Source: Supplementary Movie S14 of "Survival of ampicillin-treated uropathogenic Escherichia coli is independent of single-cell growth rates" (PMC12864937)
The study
The authors grow the clinical isolate CFT073 in microfluidic chambers, film single cells before, during and after ampicillin, and ask which cell properties, such as growth rate, RpoS level or efflux pump expression, relate to a cell's fate.

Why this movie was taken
It belongs to the efflux experiments. The cells carry ptolC-mCherry, a chromosomal transcriptional reporter for tolC, part of the AcrAB-TolC efflux pump. They are in M9 glucose medium (label "M9"); a companion movie uses slow-growth medium. Phase contrast (grey) is merged with fluorescence (red, taken to be mCherry). The large circle is the SU-8 microchamber; the small inner circle is a pillar supporting the membrane. Ampicillin (50 µg/ml) flows for 5 h, stated as hours 3-8, then is washed out. White arrows are the authors' marks; their meaning is not given in the text available. Images every 5 min; clock in h:min, 00:00 to 14:00. Scale bar 5 µm.

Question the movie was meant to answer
Is a cell's tolC reporter level, before or during ampicillin, related to what happens to that cell?

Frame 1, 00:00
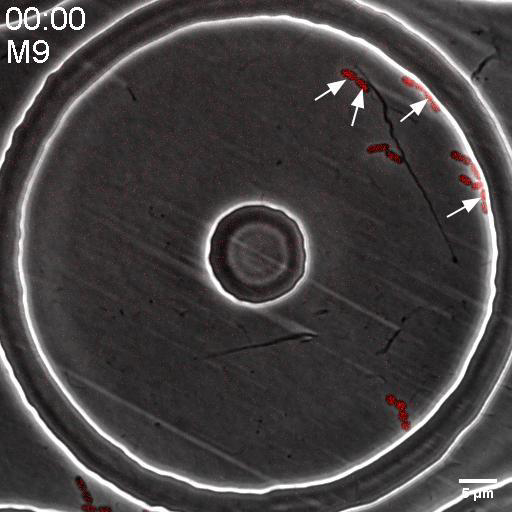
These uropathogenic *E. coli* are founder cells sitting in a drug-free chamber, before any challenge. Each is a rod enclosed by a peptidoglycan wall that must be cut and resynthesised as it grows. Ampicillin will acylate the penicillin-binding proteins that crosslink this wall, and in growing *E. coli* this typically ends in lysis. The drug enters through outer-membrane porins, and AcrAB-TolC can pump some of it back out of the periplasm, so cells with more pump might be better protected. The mCherry reports *tolC* promoter activity, not pump number or efflux. Because it is probably stable and diluted mainly by growth, a slow-growing cell could also look bright. If a cell lyses, it should lose this cytoplasmic signal.

At present every cell I can make out holds mCherry, so basal *tolC* expression does not need the drug. The cells are short rods about 2-3 µm long, many joined end to end, which suggests recent division; those at the lower wall are nearly ovoid. No filaments, bulges or ghosts are visible. Reporter differences are modest: the lower chain and the arrowed upper pair are about 1.4 times as bright as the free pair nearest the pillar, and cells against the wall look paler partly because its phase halo adds to their signal. In legends of companion movies, arrows mark cells followed to their fate; here that fate is still unknown.

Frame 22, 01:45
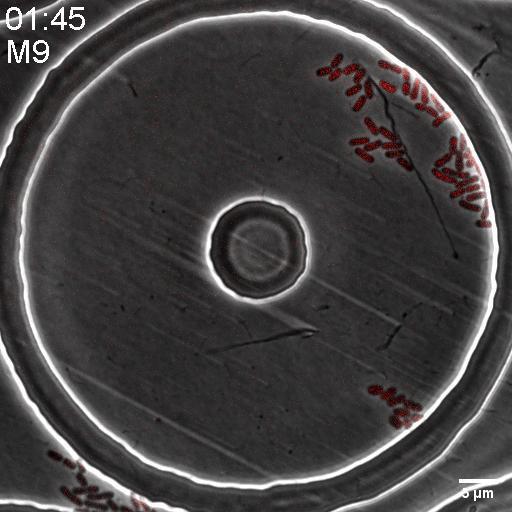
The bacteria are in balanced, drug-free growth, elongating and dividing by binary fission. In the free cluster nearest the pillar, two rods become about eight in 105 minutes, roughly two rounds of division, or a doubling time near 50 minutes. The arrowed pair above it keeps a similar pace. Daughters slide from end-to-end into side-by-side packing, and I see no filamentation or lysis. The group at the lower wall roughly doubles from about four short cells, so it may be growing more slowly, though crowding makes counts uncertain.

All lineages still carry mCherry, but the two measurable groups handle it differently. In the free cluster the level falls by about a third in the first hour and then holds steady while the cells keep growing, so its *tolC* promoter must be making new reporter. In the lower group, brightness falls to about 40% of its starting value by 01:45, and the group's total signal does not rise although its cells multiply. It is therefore mostly diluting reporter made before the movie, with little net synthesis; its phase contrast stays similar, so lost focus is an unlikely cause. Rapid wall synthesis should make all these cells vulnerable to ampicillin, and each arrowed founder's fate must now be followed through its descendants.

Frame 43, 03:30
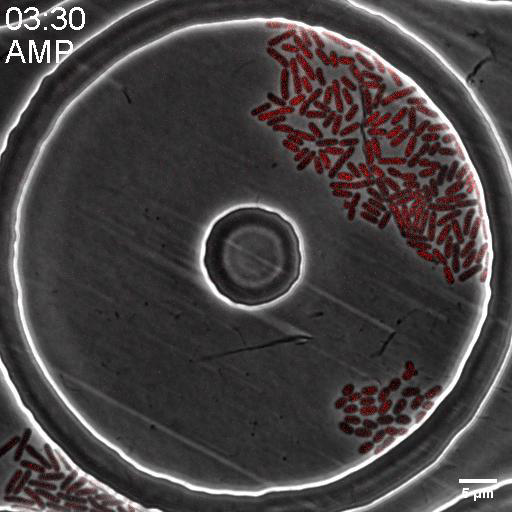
The colony enters ampicillin while growing actively, and the first envelopes are already failing. By 02:55, still in M9, the clusters near the upper wall have merged into one sheet. By 03:30 it holds roughly four times the cells seen at 01:45, so the doubling time stays near 50 minutes. The label reads AMP by 03:10, and at 03:30 nearly all cells are intact, with no ghosts. A few cells have become lumpy, however: one above the lower group is three-lobed, and another at the sheet's edge near the pillar pushes out side bulges, probably membrane protruding through weakened wall. Some rods look longer, possibly early division block through PBP3 inhibition, but unseparated pairs could look alike.

The lower group roughly triples, so it lags only modestly. Its cells remain short and ovoid, suggesting a trait inherited within this group, cause unknown.

The *tolC* reporter shows no general jump: the upper sheet holds the level it had at 01:45, and the lower group has settled lower, at about 60% of it. The brightest patch lies where cells crowd and probably overlap, so it need not mean induction.

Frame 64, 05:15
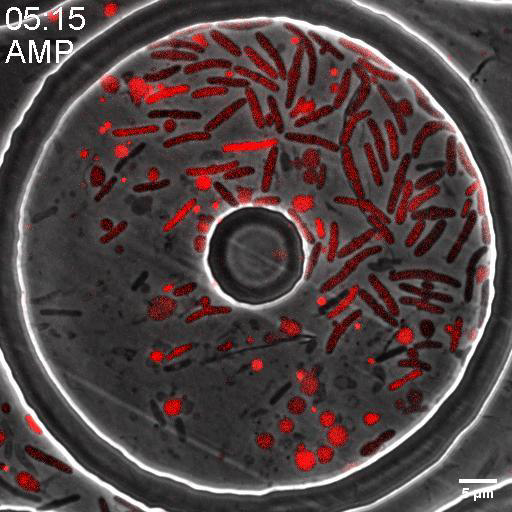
Ampicillin has uncoupled growth from division, and the colony is now dying. Surviving rods in the upper sheet lengthen from about 3 to 5-7 µm while their number falls, consistent with blocked septation, probably through PBP3, while side-wall growth continues. The three-lobed cell above the lower group is a pale ghost by 03:35, and more ghosts follow beside that group by 03:50. Rods at the sheet's edge bulge by 03:50-04:05, the membrane probably pushing through weakened wall, and loss accelerates after 04:40. Ghosts lack mCherry, as expected once cytoplasm escapes. The ovoid lower cells swell into spheres instead of filamenting, and many disappear; remaining spheres are probably wall-deficient but still enclosed. Some short, dim rods at the sheet's leading edge also push out bulges after 05:00 without bursting.

Reporter level drifts upward in general: the typical cell in the upper sheet is about 1.5 times as bright at 05:15 as at 03:30, and some rods, spheres and fragments turn very bright. One rod near the pillar brightens within 15 minutes, perhaps too fast for *tolC* induction and mCherry maturation alone; loss of phase darkness in a dying cell could contribute. Brightness here therefore need not mean protection.

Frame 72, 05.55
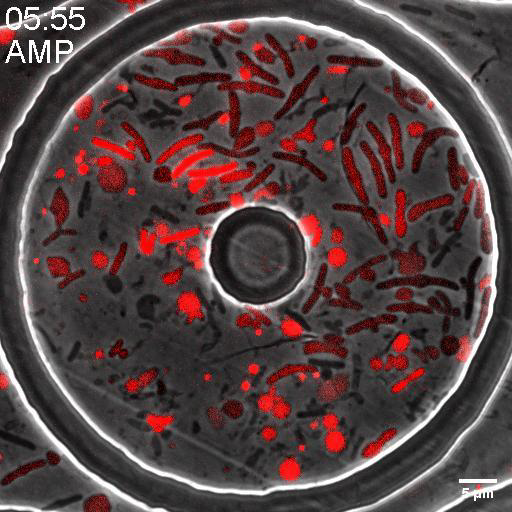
Ampicillin killing now sweeps through the upper sheet. Intact rods fall by roughly half, most steeply after 05:35, and leave shrivelled, reporter-negative ghosts among survivors, so lysis remains cell by cell rather than synchronous. Some remaining rods reach 8-10 µm, so they still add mass without dividing. Several now swell near midcell, where an unfinished septum is probably the weakest wall. Between pillar and wall, one bulged cell rounds into a sphere almost 4 µm wide by 05:40, its membrane apparently still holding mCherry.

The very bright rods behave differently. The one I flagged near the pillar stays rod-shaped for 40 minutes without lengthening, and two neighbours brighten beside it, also without clear elongation. Arrested growth with continued *tolC* expression could do this, but so could a damaged, phase-pale cell that has kept its protein. Meanwhile, a dim parallel group closer to the outer wall also persists. High reporter signal is therefore neither necessary for lasting this long nor proof of viability; regrowth after washout must decide.

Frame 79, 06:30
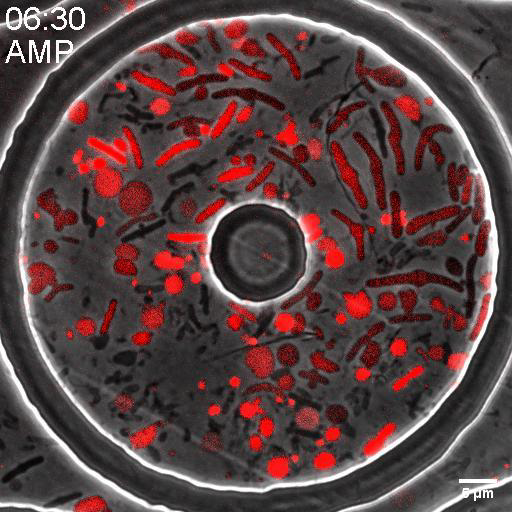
Ampicillin now kills very bright, non-elongating cells too. Two strongly mCherry-positive rods beside the pillar stay intact to 06:10, but by 06:20 rod-shaped, reporter-negative ghosts lie in their place. Their envelopes had therefore held the protein until an abrupt breach, probably local enough for the sacculus to keep its shape. A high reporter level did not prevent lysis.

Several other rods nearby brighten without lengthening, including one above the lysed pair. With growth stopped, continued synthesis or mCherry maturation would no longer be diluted, though fading phase darkness could exaggerate the rise. By contrast, dim rods in the parallel group lengthen from about 8 to 10-11 µm, some swelling near midcell, so their growth machinery still works; one neighbour becomes a ghost. At the left wall, a dim cell with a large bulge and a short rod-like arm enlarges from about 14 to 19 µm² after 06:10 while keeping its reporter level, so a visibly wall-damaged cell is also still growing.

Left of the pillar, another bulged cell rounds into a sphere over 4 µm wide, probably as membrane escapes its weakened wall. Both bright and dim cells thus survive and die, with washout still ahead.

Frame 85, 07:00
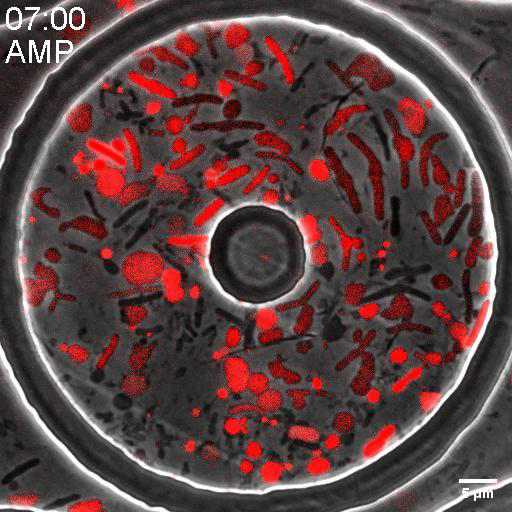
Ampicillin is still lysing cells at both ends of the reporter range, each in an abrupt step. The bright, non-lengthening rod I flagged above the lysed pair still holds mCherry at 06:35 but is a reporter-negative ghost by 06:40. A bright sphere beside the pillar becomes one by 06:45, and a bright swollen cell below it by 07:00. Among dim cells, the long filament on the outer-wall side, already swollen midway, lyses by 06:35, and a shorter straight rod nearby by 06:55. Dying within one frame interval suggests turgor bursting a failed envelope, whatever the *tolC* history.

The remaining parallel filaments lengthen little now, and one develops a clear midcell bulge, so growth may be slowing there. It has not stopped everywhere: the dim, bulged cell at the left wall goes on enlarging, to about 22 µm², and becomes lobed rather than round. The large sphere left of the pillar drifts and swells from about 4.5 to over 5 µm, suggesting that its membrane is still sealed and stretching or being added.

Two bright rods touching the pillar keep their shape and length. They may be dormant, or dead but sealed; only regrowth after washout would distinguish these.

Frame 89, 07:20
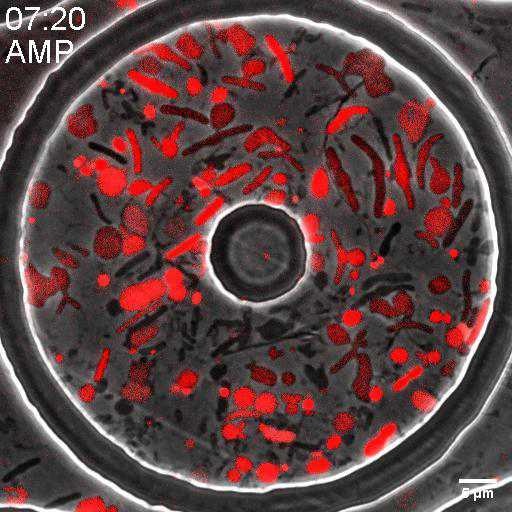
Ampicillin keeps bursting cells one at a time while other damaged cells go on growing. Near the upper-left wall, a very bright rod holds mCherry through 07:15 and is a rod-shaped ghost by 07:20. Its pale core beforehand suggests altered optical density, so its brightness was probably not all *tolC* expression. Below the pillar, a bright sphere lyses by 07:05, and two dimmer cells beside it leave ghosts by 07:20.

On the left, a bent cell and a dim, bulged one each appear to round into mCherry-retaining spheres, about 3 and 4 µm wide, mainly after 07:15. This speed suggests sudden wall failure with rapid reshaping, rather than growth. Growth does continue in the dim, lobed cell at the left wall, which spreads along the wall to roughly 30-35 µm². Its mCherry per area hardly changes, so its total reporter rises too: it is making new cytoplasm with ampicillin present, and not merely flattening.

The two dim parallel filaments barely lengthen. A bulged neighbour and a curved rod brighten without clear elongation, consistent with less dilution or fading phase darkness. Both bright rods at the pillar persist, one pivoting; their viability remains untested.

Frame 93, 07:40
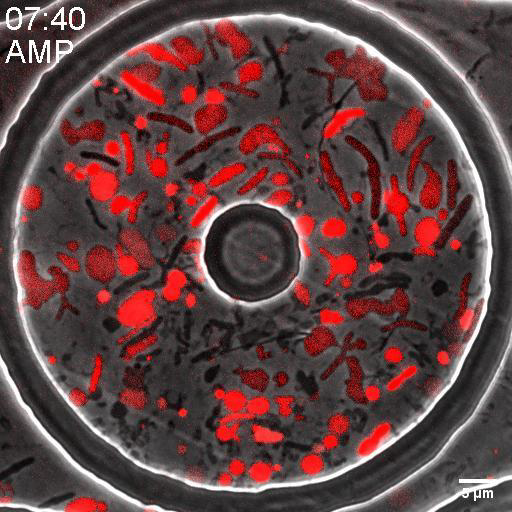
Ampicillin is still bursting cells abruptly, and it now claims one of the two bright rods I flagged at the pillar. That rod holds mCherry to 07:30 and is a rod-shaped ghost by 07:35, so its prolonged arrest and high reporter level did not ensure survival, although its viability before bursting is unknown. A bright rod near the upper wall and a dim sphere right of the pillar lose signal in the same five minutes, again across the reporter range.

In the parallel group, the bulged filament shortens from about 10 to 8 µm while its midcell bulge widens to over 3 µm and its arms narrow. Cytoplasm and membrane are probably flowing through a wall breach rather than the cell growing, and the thicker bulge could look brighter without *tolC* induction. Its two dim neighbours keep their shape without measurable lengthening.

Growth under the drug instead belongs to dim, lobed cells. The one at the left wall exceeds 40 µm², another right of the pillar stretches and enlarges by about a fifth, and a small one below the pillar grows from about 8 to 10 µm², all at steady mCherry per area. *E. coli* with blocked wall synthesis can grow in this amoeboid way elsewhere, there in osmotically protected medium [PMC7991099]. The other pillar rod persists, still untested by regrowth.

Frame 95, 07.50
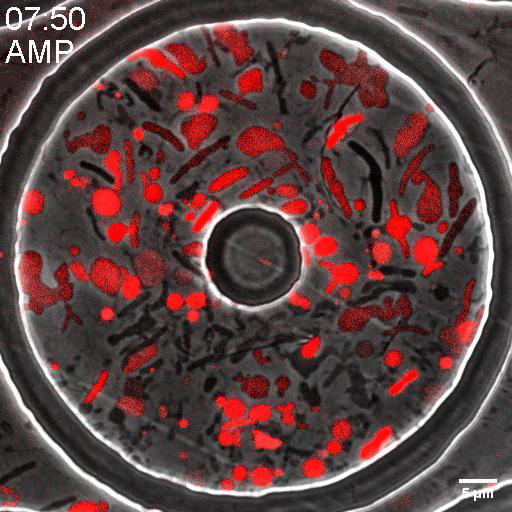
Ampicillin lysis surges within one five-minute step, again across the reporter range. Between 07:45 and 07:50, a very bright rod near the upper-left wall, a dim filament about 12 µm long between pillar and outer wall, and a cluster of dim, crossed cells below and right of the pillar all lose mCherry. The filament keeps its shape and stays darker than older ghosts in phase, so soluble protein probably leaked through a small breach before denser contents such as ribosomes and DNA.

The large, bright sphere left of the pillar also bursts, showing that rounding up only postponed its death. Nearby, a dim oblong cell rounds into a sphere just over 4 µm wide, and a bright cell on the opposite side of the pillar rounds up too. Above the pillar, a rod seems nearly to double in length in five minutes, too fast for growth; end-to-end alignment with a neighbour is likelier. The bright pillar rod persists unchanged, with washout close.

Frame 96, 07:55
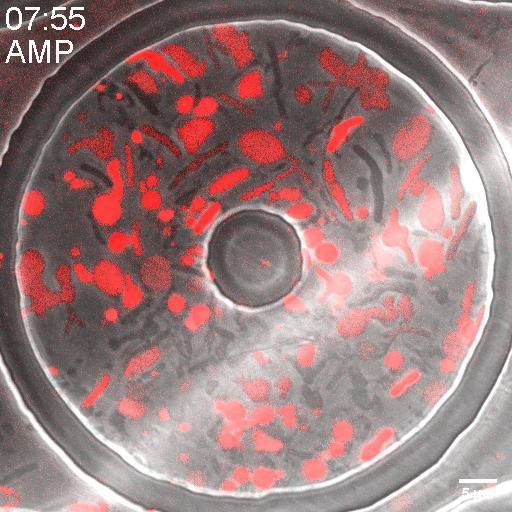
The surviving bacteria mostly hold their state through this last stretch of ampicillin, and I can identify no new lysis with confidence. A bright disturbance in the phase image overlies the cells right of and below the pillar. Their paler signal is therefore not mCherry loss, and the paler ghosts need not have leaked more of their contents. One moderately bright sphere right of the pillar is nearly lost in this haze, so its fate is unclear.

Where the view is better, remodelling continues. Above the pillar, a moderately bright, oblong body with a thin tail becomes rounder, probably as membrane and cytoplasm draw into the bulge from weakened wall. Left of the pillar, a bright sphere now looks continuous with the rod-like arm above it, perhaps two parts of one wall-damaged cell, though contact could look the same. The bright rod at the pillar and the very bright curved cell near the upper right keep their shape. Persistence still does not establish viability; the label still reads AMP.

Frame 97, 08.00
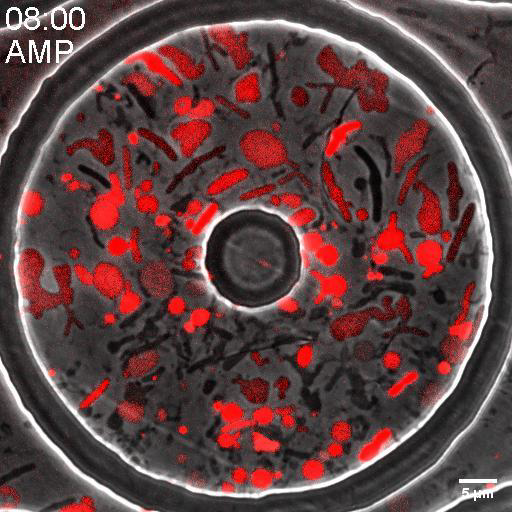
At the end of the stated five-hour ampicillin exposure, most remaining mCherry-positive cells still hold their protein, while at least one rounded cell appears to lose its integrity. As the phase haze clears, the strong signals right of the pillar return, and nearby ghosts look dark again, so their paleness at 07:55 was optical, not leakage. The sphere whose fate I left open is the exception: only small mCherry-positive bodies remain at its place. It probably ruptured or fragmented, some membrane resealing around cytoplasm.

Left of the pillar, the arm above the bright sphere shortens by about 1.5 µm while the sphere stays broad. This favours one cell drawing its contents into a bulge, over two cells touching. Changed focus makes smaller width differences unreliable.

The bright pillar rod and the upper-right curved cell persist without growing. The dim lobed cells below, right of and left of the pillar have instead enlarged right through the last hour of exposure, the left one roughly doubling to about 50 µm². Persisting cells therefore span the reporter range, but those that visibly grow are the dim ones; whether they can divide is still untested.

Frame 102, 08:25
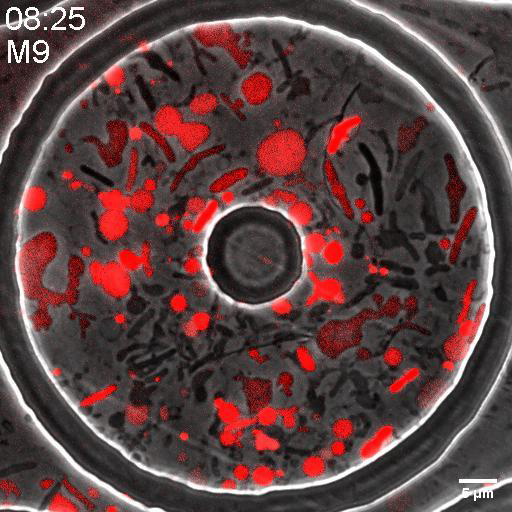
Removing ampicillin does not stop the killing: the medium label changes to M9 by 08:05, yet lysis continues, including in very bright cells. A dim filament and a bulged neighbour right of the pillar empty by 08:10, a dim lobed body at the upper-right wall by 08:15, and a bright sphere and a bright tailed cell by 08:20 and 08:25. Acylated PBPs recover slowly and broken walls remain weak, so damage outlasts the drug; residual drug or an osmotic change could contribute.

Some cells leak more gradually. An oblong body near the outer wall widens and pales by 08:15, then shrinks but keeps weak mCherry, suggesting a small breach, perhaps partly resealed. A small sphere above also expands and pales before emptying by 08:25. The body above the pillar instead draws in its tail and rounds to over 6 µm, still sealed.

The bright pillar rod, the upper-right curved cell and two dim parallel filaments persist without growing. The dim lobed cells keep growing across the medium change: below the pillar one goes from about 12 to 17 µm² by 08:25, and those right and left of the pillar gain roughly a quarter, with little change in mCherry per area. None has divided into separate cells yet.

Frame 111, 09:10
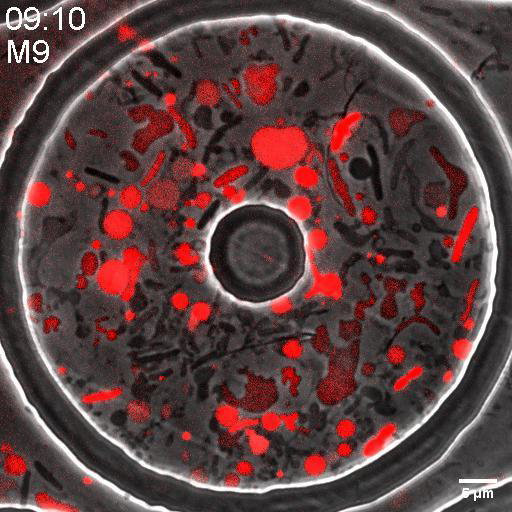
Ampicillin damage keeps killing for more than an hour after washout, while the dim lobed cells that grew through the drug begin to break into pieces. Right of the pillar, the large lobed cell enlarges, narrows at several points by 08:45 and is notched by 08:50; by 09:10 several mCherry-positive pieces have separated from it. At the left wall, the arm of a crescent that has grown beyond 70 µm² pinches into beads by 08:45. Its main part bursts by 08:50, but some beads keep their reporter, so shedding pieces lets part of this lineage outlive the parent. The cell below the pillar reaches about 25 µm², over three times its 07:20 area, which is a doubling time near 65 minutes at nearly constant mCherry. This rules out simple relaxation or flattening.

The bright rod I had followed beside the pillar keeps its shape and strong mCherry through 08:50, dims by 08:55 and is a dark ghost by 09:00, its signal draining over five to ten minutes, probably through a small breach. Persisting through treatment with high reporter did not make it a survivor. A bright two-lobed body empties by 08:30 and a dim curved rod by 08:35, so losses still span the reporter range.

The giant body above the pillar widens to about 7.5 µm, and a straight rod at the right wall brightens without lengthening. Other bright rods and the upper-right curved cell hold their length.

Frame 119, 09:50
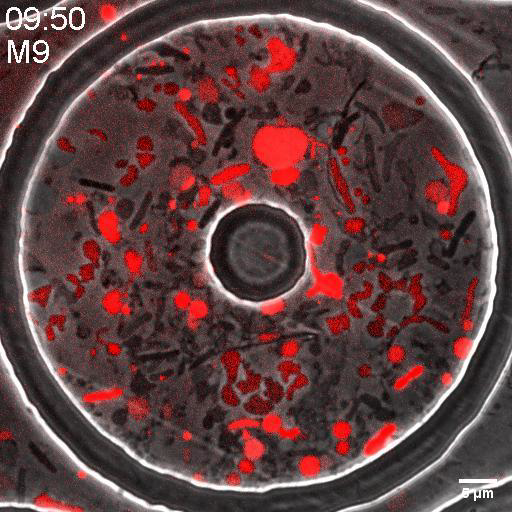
Fragmentation of the dim, wall-damaged cells now spreads to every group. The lobed body near the upper-left wall splits into at least four pieces between 09:10 and 09:25. The body below the pillar develops clefts by 09:25 and comes apart between 09:35 and 09:50, and the beads at the left wall extend into a short chain. The pieces are smooth-edged, keep their reporter and come from bodies that had been growing, so irregular division of living, wall-deficient cytoplasm is the likelier reading. *E. coli* protoplasts enlarged in ampicillin can divide from such amorphous shapes once it is removed, though only a minority do [PMC6463199]. Passive fragmentation remains possible until the pieces themselves grow and divide again.

Delayed death continues across reporter levels. The right-wall rod that had brightened is a ghost by 09:20, the bright sphere left of the pillar is lost by 09:35, and the long-followed upper-right curved cell is a ghost at 09:50. The large remnant of the right-hand lobed cell, drifting beside the fragmenting body, brightens and then disappears in that last step, while the smaller pieces it shed persist. Left of the pillar, a cell swells to nearly 5 µm, paling before it empties, suggesting leakage. Bright lower-wall rods hold their length, apparently without growing.

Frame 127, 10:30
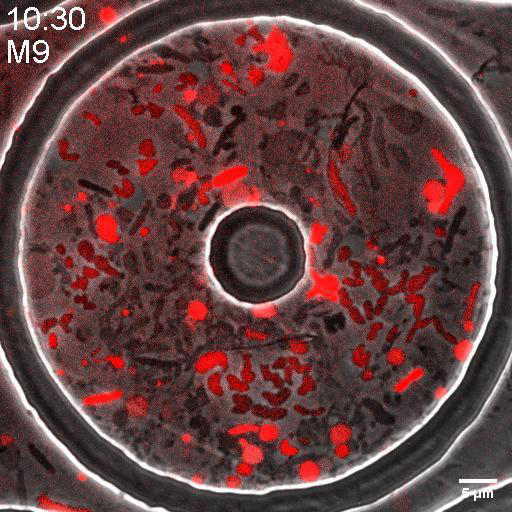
Dim, misshapen survivors are now growing back, which makes passive fragmentation an unlikely explanation for the earlier pieces. Below the pillar, the cluster goes from about eight or nine broad bodies to more than a dozen smaller, bent rods and spreads over a wider area. Right of the pillar, lobed bodies lengthen into narrower, branching chains, and a group near the left wall follows. Drug-free PBPs are probably rebuilding the wall while division resumes; enlarged *E. coli* protoplasts elsewhere regain rod shape over repeated, irregular divisions [PMC6463199].

Sister pieces already differ. At the upper-left edge of the cluster below the pillar, one fragment of the dim parent body turns very bright between 10:00 and 10:30 without dividing, while its sisters multiply and stay dim. Its high reporter therefore arose after the drug, from the same cytoplasm, and goes with stalled division.

The giant body above the pillar lyses between 09:55 and 10:00, so its size did not signal recovery; its bright companion persists to 10:15, is swollen and pale by 10:20 and then disappears. A bright sphere left of the pillar and the rod at the lower-right wall are lost too. Other bright rods remain without growing.

Thus only dim lineages visibly recover, though growth itself dilutes mCherry, so low reporter may be a consequence, not a cause. A diffuse haze also climbs, even over the pillar, so brightness is now comparable only between neighbours.

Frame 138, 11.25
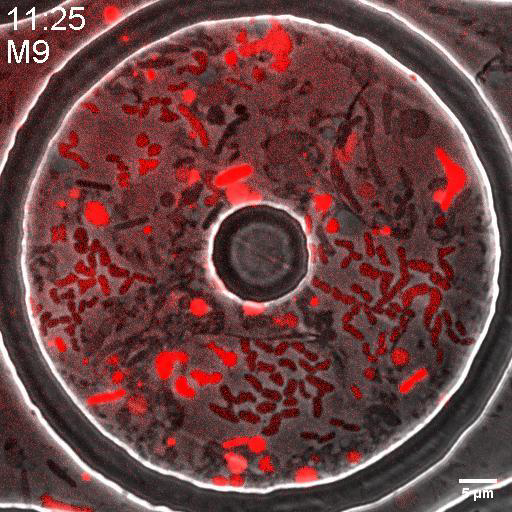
Three dim lineages are now regrowing as a population, with rod shape and regular division increasingly restored. Below the pillar, the cluster roughly doubles in 55 minutes, close to the pre-drug pace, and its bent, lumpy cells give way to shorter, more uniform rods. The groups to the left and right expand too. Working PBPs have probably rebuilt the sacculus and septation, although a thick, bent cell on the right remains undivided.

At the edge of the lower cluster, more sisters diverge: several lobed cells derived from the same dim body brighten over tens of minutes without multiplying, one keeping a bulb and tail, while adjacent dividing rods stay dim. Continued *tolC* expression with little dilution could explain this, as could stress induction or a thicker body. High reporter here therefore accompanies failed or delayed division and arises after the drug has gone.

Late losses continue: a bright sphere near the lower wall is gone by 10:50, the bright body right of the pillar by 11:00, and a curved rod above it fades to a ghost after 11:00.

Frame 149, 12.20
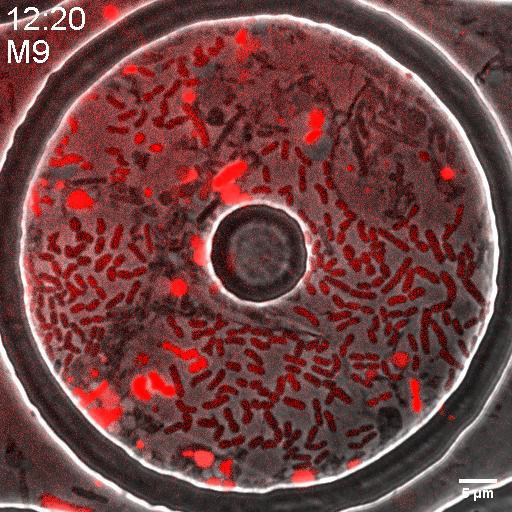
Recovery is now exponential regrowth, and a fourth dim lineage has joined it: near the upper-left wall, bent and lumpy cells have become about thirty mostly regular rods. They descend from the pieces of a lobed body that had already enlarged there before washout. The groups below, left and right of the pillar each roughly double in 55 minutes, close to the pre-drug pace. The thick, bent cell on the right has given way to longer, narrower rods, suggesting that septation caught up, though some descendants remain long.

Strongly mCherry-positive bodies still do not visibly multiply. One at the top rounds into a paler sphere about 7 µm wide at 11:45 and is gone by 11:50; the angular one at the right wall disappears by 12:00, leaving a small bright remnant. The expanding dim population probably pushes others aside: a pair right of the pillar moves upward, and a lobed cell is carried to the lower-left wall. Reporter and recovery thus remain inversely associated here, although dilution by growth still clouds causality.

